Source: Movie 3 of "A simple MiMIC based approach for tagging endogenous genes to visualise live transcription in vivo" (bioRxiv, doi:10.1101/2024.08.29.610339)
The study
The authors build fly stocks that let MS2 or PP7 stem loops be inserted by crossing into genes carrying a MiMIC insertion. Fluorescent coat proteins bind the loops in newly made RNA, so an active transcription site can appear as a bright spot in a nucleus.

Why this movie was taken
It tests imaging of both copies of one endogenous gene, pxb, together. In a living Drosophila embryo in nuclear cycle 14, one pxb allele carries 24xMS2 loops and the other 24xPP7 loops, both in an intron. Green is the MS2 coat protein (MCP) fused to a green fluorescent protein, probably eGFP; magenta is the PP7 coat protein (PCP) fused to mCherry; blue is histone-BFP, marking nuclei. Panels, left to right: MS2 channel, PP7 channel, merge with nuclei. The printed clock runs from 00m00s to 35m59s over 98 frames, about 22 s apart. Spinning disk confocal. A scale bar is drawn, but its length is not stated for this movie.

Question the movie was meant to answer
Can transcription from each pxb allele be seen in the same embryo, and where and when do the signals in the two channels appear?

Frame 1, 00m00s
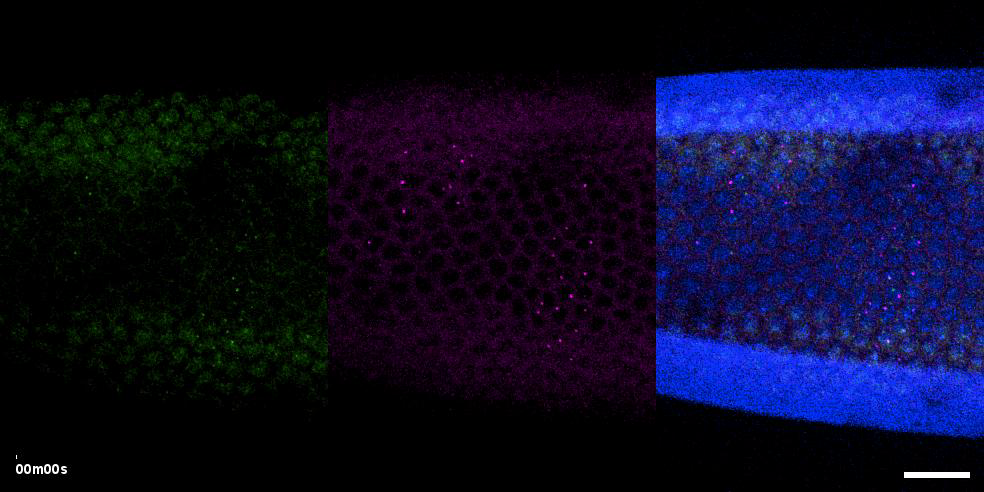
This is a Drosophila embryo in nuclear cycle 14, when a single layer of nuclei lies beneath the surface, membranes are normally growing in between them to form cells, and the zygotic genome takes over from maternal RNA. As RNA polymerase II crosses the tagged pxb intron, the nascent RNA folds into MS2 loops from one allele or PP7 loops from the other, and MCP or PCP gathers on them. A spot therefore reports ongoing or very recent transcription, and it should fade once the intron is spliced out and degraded or released. With each homologue read separately, the movie can ask whether the two copies fire together or independently.

Transcription is already under way in a minority of nuclei. PCP spots fall into two groups along the embryo's long axis, separated by mostly silent nuclei, which suggests positional control of pxb. MCP spots are fewer and fainter; some lie beside or overlap PCP spots, especially in the group on the right, so both alleles are probably active in a few nuclei. Unbound PCP is depleted from nuclei, which appear as dark holes, whereas MCP looks nuclear near the embryo's flanks. These different backgrounds could hide weak MS2 sites, so a missing MCP spot does not yet prove a silent allele.

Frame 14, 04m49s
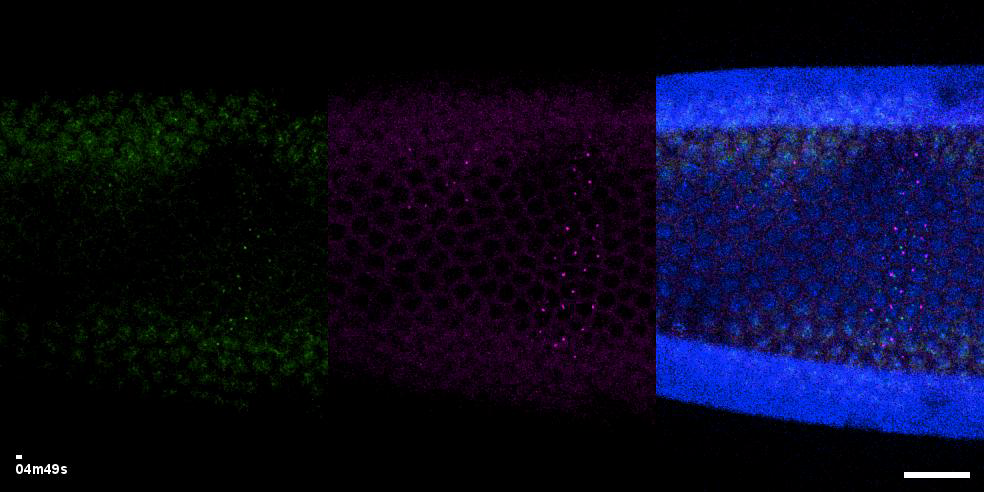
The pxb pattern is becoming spatially sharper: nuclei in the right-hand group switch on while the left-hand group weakens. Over about five minutes, PCP spots on the right fill in from a loose cluster near one flank to a band a few nuclei wide that runs across most of the visible surface, recruiting nuclei toward the opposite flank. The left-hand sites mostly dim, and the isolated one nearer the middle is lost early. General bleaching cannot easily explain this, because the right-hand sites stay bright. Probably, changing positional transcription factors are sustaining pxb in one band and withdrawing support from the other.

MCP spots also appear along the right-hand band, so both alleles respond to the same positional cue. Many sit near a PCP spot without overlapping it, as expected if the homologues are still apart. In one mid-band nucleus, however, MCP and PCP coincide for the whole five minutes, so there both alleles are probably firing close together; so long an overlap is hard to explain by a passing contact, though the two loci could still differ in depth. MCP sites remain fewer, but their weak contrast prevents a conclusion about allele independence.

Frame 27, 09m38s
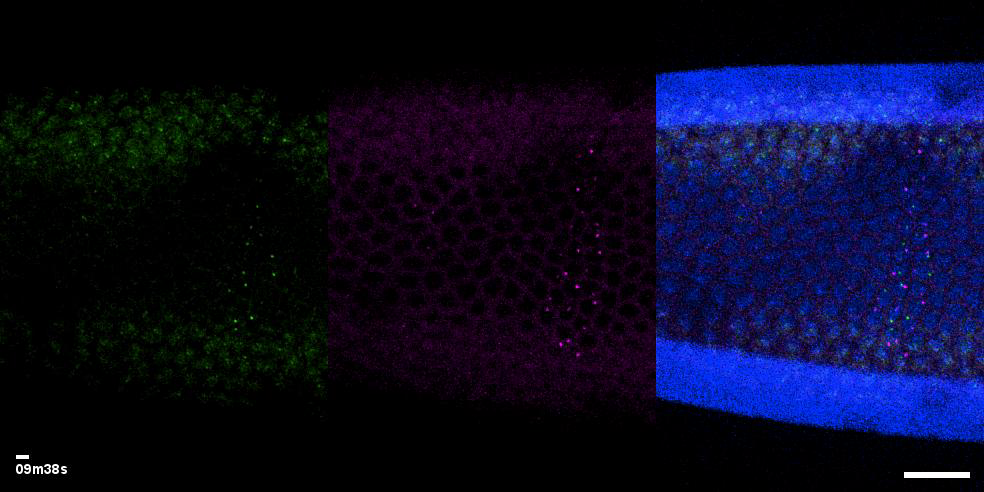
The pxb band has moved from recruitment to maintenance: most of its nuclei keep transcribing, while the left-hand group falls nearly silent. PCP sites in the band hold similar positions throughout, although some flicker. If the labelled intron is spliced quickly, sites this persistent need repeated polymerase initiation rather than one early burst; in fly embryos some introns are removed at once and others later (PMC8906543), so slow splicing could lengthen each signal. On the left, a few PCP sites blink back before only faint ones remain, so support there is waning through intermittent firing rather than a clean shutoff.

MCP sites are clearer within the band, showing sustained output from the other allele too. The alleles do not keep a fixed distance. In the mid-band nucleus where MCP and PCP had coincided, MCP drops out at about 6 min and returns by about 8 min roughly a third of a nuclear spacing from PCP. In another, near the band's far edge, they overlap briefly and then stay side by side for minutes: probably two active homologues close together but not stably paired. At the upper flank, faint MCP and PCP sites appear together in one nucleus from about 6 min. Other MCP puncta in the flanks mostly lack PCP partners and occur well outside the band, so some may be coat-protein background rather than pxb.

Unbound PCP between nuclei is dimming while the nuclear holes keep their size, so bleaching, not nuclear growth, is the simplest reading.

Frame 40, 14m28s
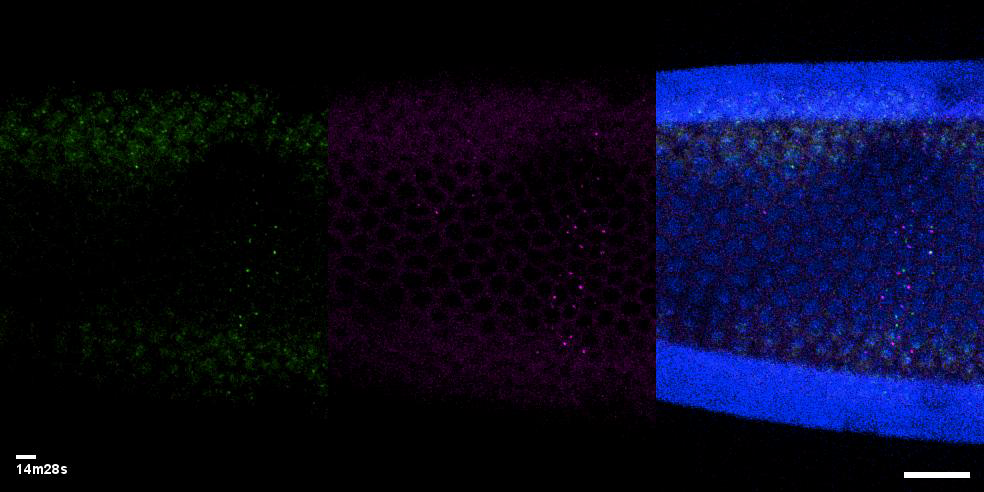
Transcription of pxb stays in maintenance: the band keeps its place along the embryo, with MCP and PCP sites still active in many of its nuclei. It is also beginning to lose outlying members. Several sites toward the upper flank dim, including a PCP site that had lasted several minutes, and a PCP site at the lower right edge goes out. The change is nucleus by nucleus: PCP at the very edge of the upper flank brightens, with MCP close to it, and PCP stays bright elsewhere in the band, which argues against bleaching alone.

At the band's right edge, neighbouring MCP and PCP sites come together in one nucleus and overlap by the end. Both alleles are therefore probably firing there at once. The homologues may be pairing, which in other work becomes more frequent over the first six hours of development (PMC8294847), but one overlap could also be transient contact or alignment in depth. Most other MCP and PCP sites remain separate.

On the left, pxb restarts in single nuclei. One PCP site, faint at 09m38s, brightens to about twice that level and then persists; a second, about two nuclei away, appears from silence and is off again within about three minutes. Outside the band, an individual nucleus can still begin firing, for very different lengths of time.

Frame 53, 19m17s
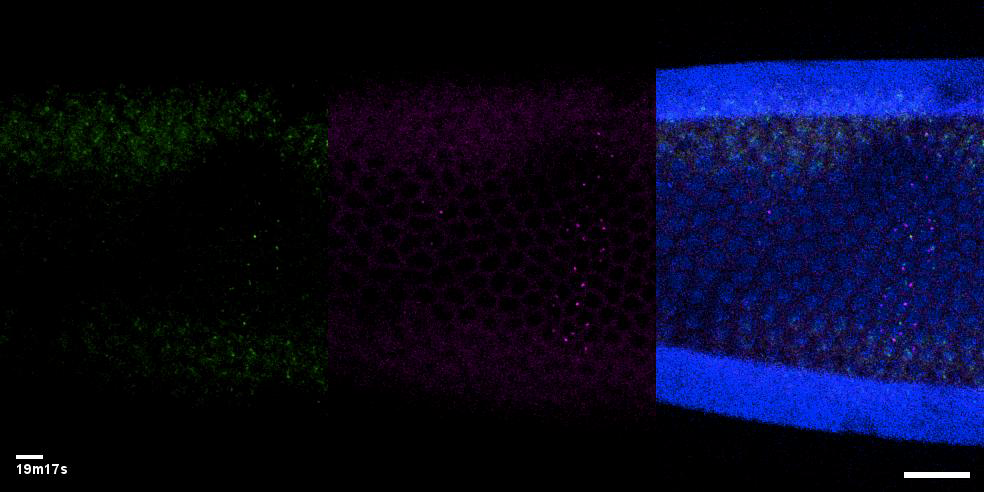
Transcription of pxb stays in maintenance, and the band tightens: PCP sites along its outer left side fade, and those that persist lie in one or two narrow files across the embryo. Polymerase is probably still being loaded on this allele, and positional input probably continues to define the same cells. A PCP site at the edge of the upper flank is bright throughout, and from about 17m48s MCP coincides with it, so both alleles are probably active there close together.

The alleles' outputs shift separately. At the band's right edge, MCP fades while PCP persists beside or over it, so that overlap did not bring matched output, and MCP has partly returned by the end. In another nucleus inside the band, a weak MCP site brightens and ends up touching a PCP site, as expected if both homologues are active and close together. These contacts differ in how long they last, so they do not yet show stable pairing, and MCP bleaching may contribute to its losses.

On the left, one PCP site persists throughout, while a neighbouring nucleus that had last fired clearly before about 9 min fires again for roughly four minutes and has faded by 19m17s, supporting intermittent firing.

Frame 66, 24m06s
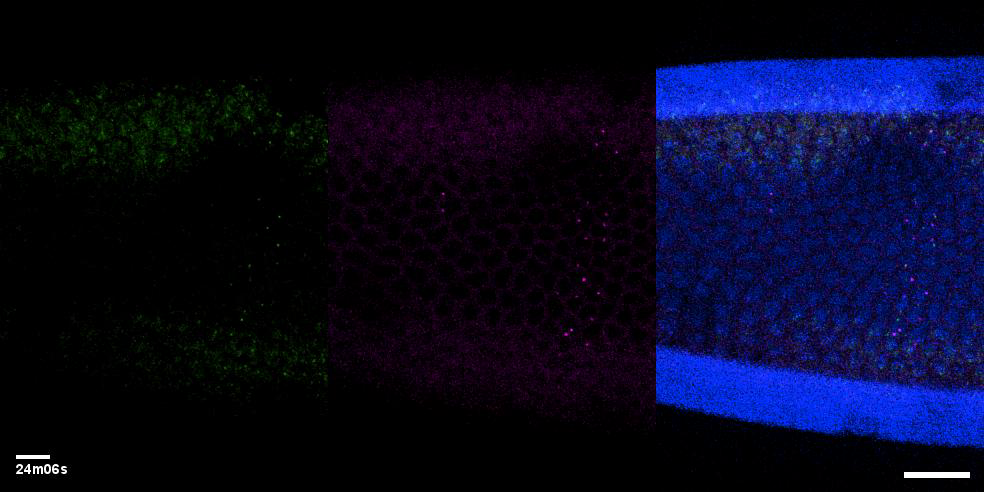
Transcription of pxb is weakening across much of the band, but the band keeps its position among the nuclei even as the nuclear sheet slides slowly toward the upper flank. Several mid-band PCP sites dim, while others stay bright and the upper-flank sites are clearer at the end. The decline is therefore local. It probably reflects lower or more intermittent polymerase loading in individual nuclei, though bleaching may contribute.

The MCP site that had brightened against a PCP site inside the band fades within about a minute, and its PCP partner dims by about 22 min, so that contact is lost from view as output falls. In the mid-band nucleus whose MCP and PCP sites had separated early on, the two meet again from about 21m30s and stay together to the end. At the upper flank, MCP and PCP coincide throughout in one nucleus, the best candidate here for paired homologues. At the band's right edge another MCP and PCP site also lie almost together at the end, while an MCP site near the lower flank persists apart from PCP. Both alleles remain active, and their closeness differs from nucleus to nucleus.

On the left, the long-lived PCP site persists but is weaker at the end, when another appears in an adjacent nucleus. Because the earlier neighbour is off, residual firing there still seems sporadic.

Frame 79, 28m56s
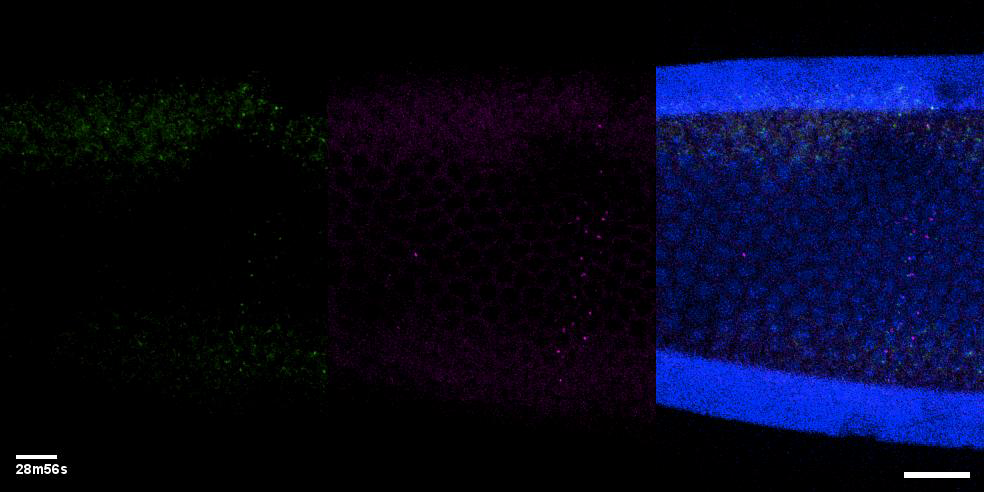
Transcription of pxb continues in the same narrow band, with different nuclei peaking at different times. Several mid-band PCP sites brighten to about 27 min and then dim. This fits intermittent polymerase loading within a stable positional domain, although small depth shifts could add flicker. Some upper-flank PCP sites are lost by the end while one appears at the lower flank; because the nuclear sheet is sliding toward the upper flank, nuclei leaving or entering sharp focus could contribute at both edges.

On the left, the long-lived PCP site fades by about 25m30s, and the site in the adjacent nucleus brightens and then fades over the next two minutes. A third, two to three nuclei away toward the middle of the visible surface and farther from the band, becomes clear by 26m42s and persists. Because sites brighten as others disappear, bleaching alone cannot explain the change; outside the band, pxb seems able to restart sporadically in single nuclei.

Mid-band, the MCP and PCP sites that had met remain overlapped until about 26 min, then lie side by side to the end. They had been together for four to five minutes. In other work, homologues judged paired were never seen to part again (PMC8294847), so this looks more like a long transient contact, or alignment in depth, than stable pairing. At the upper flank, by contrast, MCP and PCP still coincide in the same nucleus.

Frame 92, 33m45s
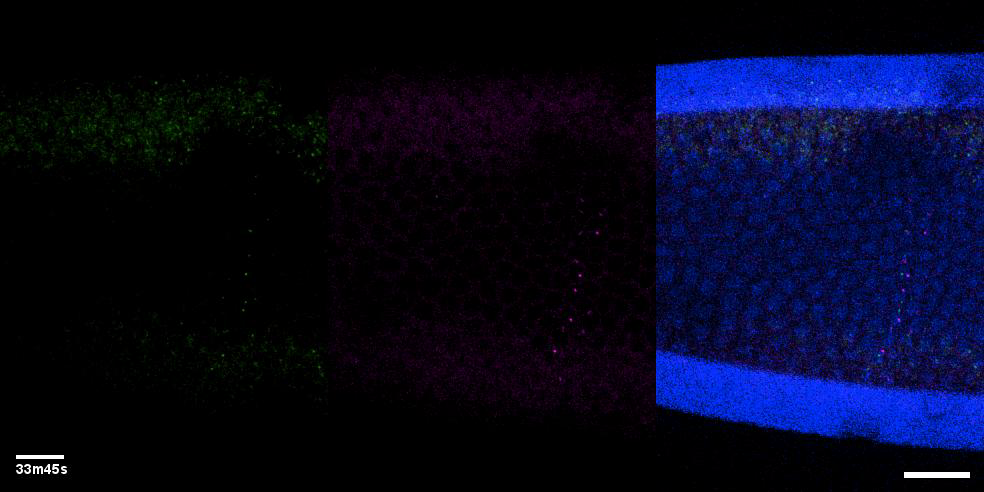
The embryo is now confining pxb transcription almost entirely to the band, which is nearly a single file of nuclei in its middle and lower parts. Most of that narrowing came earlier; PCP sites persist in the file, including one newly bright near the lower flank, so polymerase is probably still being loaded. Sites nearer the upper flank dim or disappear. The left-hand PCP site that had restarted fades from 29m40s and is gone by 31m09s, consistent with another limited period of firing outside the band. Positional support is probably concentrated in the most strongly specified cells, although PCP background between nuclei also falls, so bleaching, or the sliding of nuclei over the upper flank, may hide weak sites.

Within the file, several MCP sites lie beside PCP sites at separations small enough to share a nucleus, suggesting that both alleles are active there. The mid-band pair draws together again: MCP and PCP are nearly touching at 29m40s and coincide from about 31 to 33 min, though MCP is weak by then. This is the third period of overlap in that nucleus, with clear separations in between, so its homologues seem to meet repeatedly without locking together, unless they only align in depth. The upper-flank pair stays coincident until both sites fade at about 31 min. At the right edge MCP is lost while PCP persists, which could be one allele falling silent or weaker MCP contrast.

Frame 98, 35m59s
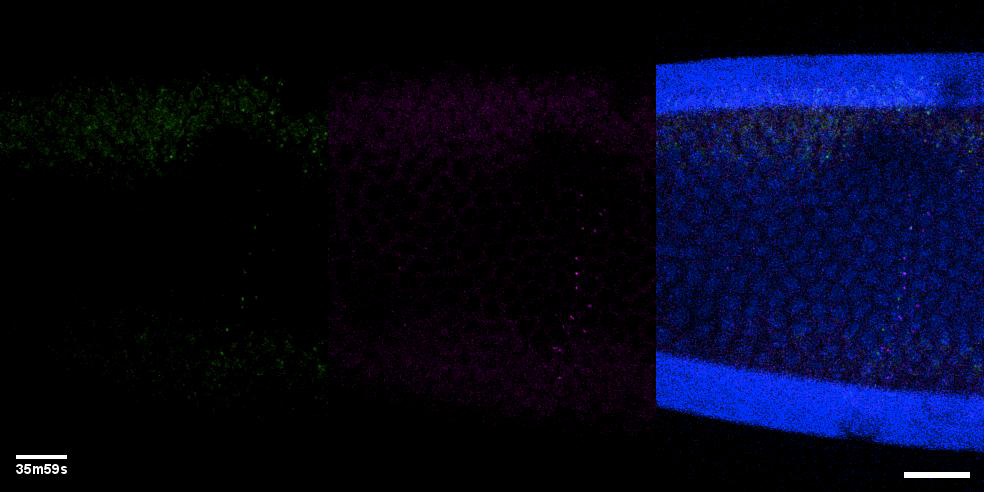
The embryo keeps pxb transcription in the same narrow band to the end of the movie. In mid-band, a single file of PCP sites persists, so polymerase is probably still reloading there. Sites toward the lower flank stay bright until 35m36s, then are weaker in the last frame, too late to tell a shutdown from flicker. Faint PCP sites in the upper part of the band are still visible at the end. Outside the band, only weak, brief PCP spots appear, not clear restarts.

In an upper-band nucleus, MCP and PCP nearly coincide, overlapping at 34m30s and again at 35m59s, with weaker signal between. Both alleles are probably firing close together there; their shared dimming could be coordinated bursting or a depth shift. Other mid-band pairs lie side by side, including the one that had met and parted before, which is apart again.

The movie shows that both pxb alleles can be read in one embryo, sharing a spatial domain. PCP reveals more sites, but weaker MCP contrast leaves independent bursting unproven.

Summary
In this nuclear cycle 14 embryo, RNA polymerase II transcribes the tagged pxb intron, and MCP or PCP gathers on the loops in RNA from each allele. A spot that persists for minutes probably needs repeated polymerase initiation, although slow splicing, as seen for some introns in fly embryos (PMC8906543), could lengthen each signal.

At 00m00s, PCP marks two groups of active nuclei along the embryo, with few active nuclei between them. By 04m49s the right-hand group has recruited nuclei into a band across most of the visible surface, while the left-hand group weakens. From about 09m38s the band stays with the same nuclei, even as the nuclear sheet slides by nearly one nuclear spacing toward the upper flank, and individual nuclei brighten and fade. The band narrows mainly between about 10 and 24 min as outlying nuclei go silent, and its middle is nearly a single file by 33m45s. Left of the band, single nuclei fire only sporadically. Positional transcription factors probably restrict pxb to these cells, although the background in both coat-protein channels falls steadily, so bleaching hides some weak late sites.

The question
The movie answers this partly. Both alleles are visible in the same embryo: MCP and PCP sites share the right-hand band, clearest at 09m38s and 19m17s and still present at 28m56s and 35m59s. Both signals are present from 00m00s, so the movie misses the onset of transcription. PCP reveals more sites. On the left, a few MCP puncta appear in the first minutes, but the later sporadic sites are seen with PCP only.

Within the band many MCP and PCP sites lie side by side in one nucleus, and a few coincide for minutes. The movie does not show whether the alleles burst independently: MCP contrast is low and falling, depth may shift, and sites cannot always be assigned to one nucleus.

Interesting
1. The pxb band narrows to nearly one file of nuclei, possibly marking a sharp positional boundary. I am moderately sure of the narrowing, less sure of its cause. Imaging full nuclear depth alongside gap and pair-rule proteins, then removing candidate regulators, would test this.

2. Left of the band, one PCP site switches on at about 10 min and fades by about 25m30s; a site in the adjacent nucleus and then one farther off fire in turn until about 31 min. This could be leaky activation where positional support has been withdrawn. I am fairly sure of the events, but they are few. Tracking nuclei in several embryos, with the tags swapped between alleles, would show whether restarts are random.

3. The two alleles behave differently from nucleus to nucleus. In one mid-band nucleus MCP and PCP coincide during the first five minutes, again from about 21m30s to 26 min and again from about 31 to 33 min, with separations between. In one upper-flank nucleus they stay together or touching from about 6 to 31 min. The first may be repeated contact without pairing, the second stable pairing, which elsewhere does not come undone once established (PMC8294847). I am fairly sure of the overlaps but not that the loci touch, because depth is not resolved. Labelling both pxb loci with DNA tags in three dimensions would separate pairing from bursting.

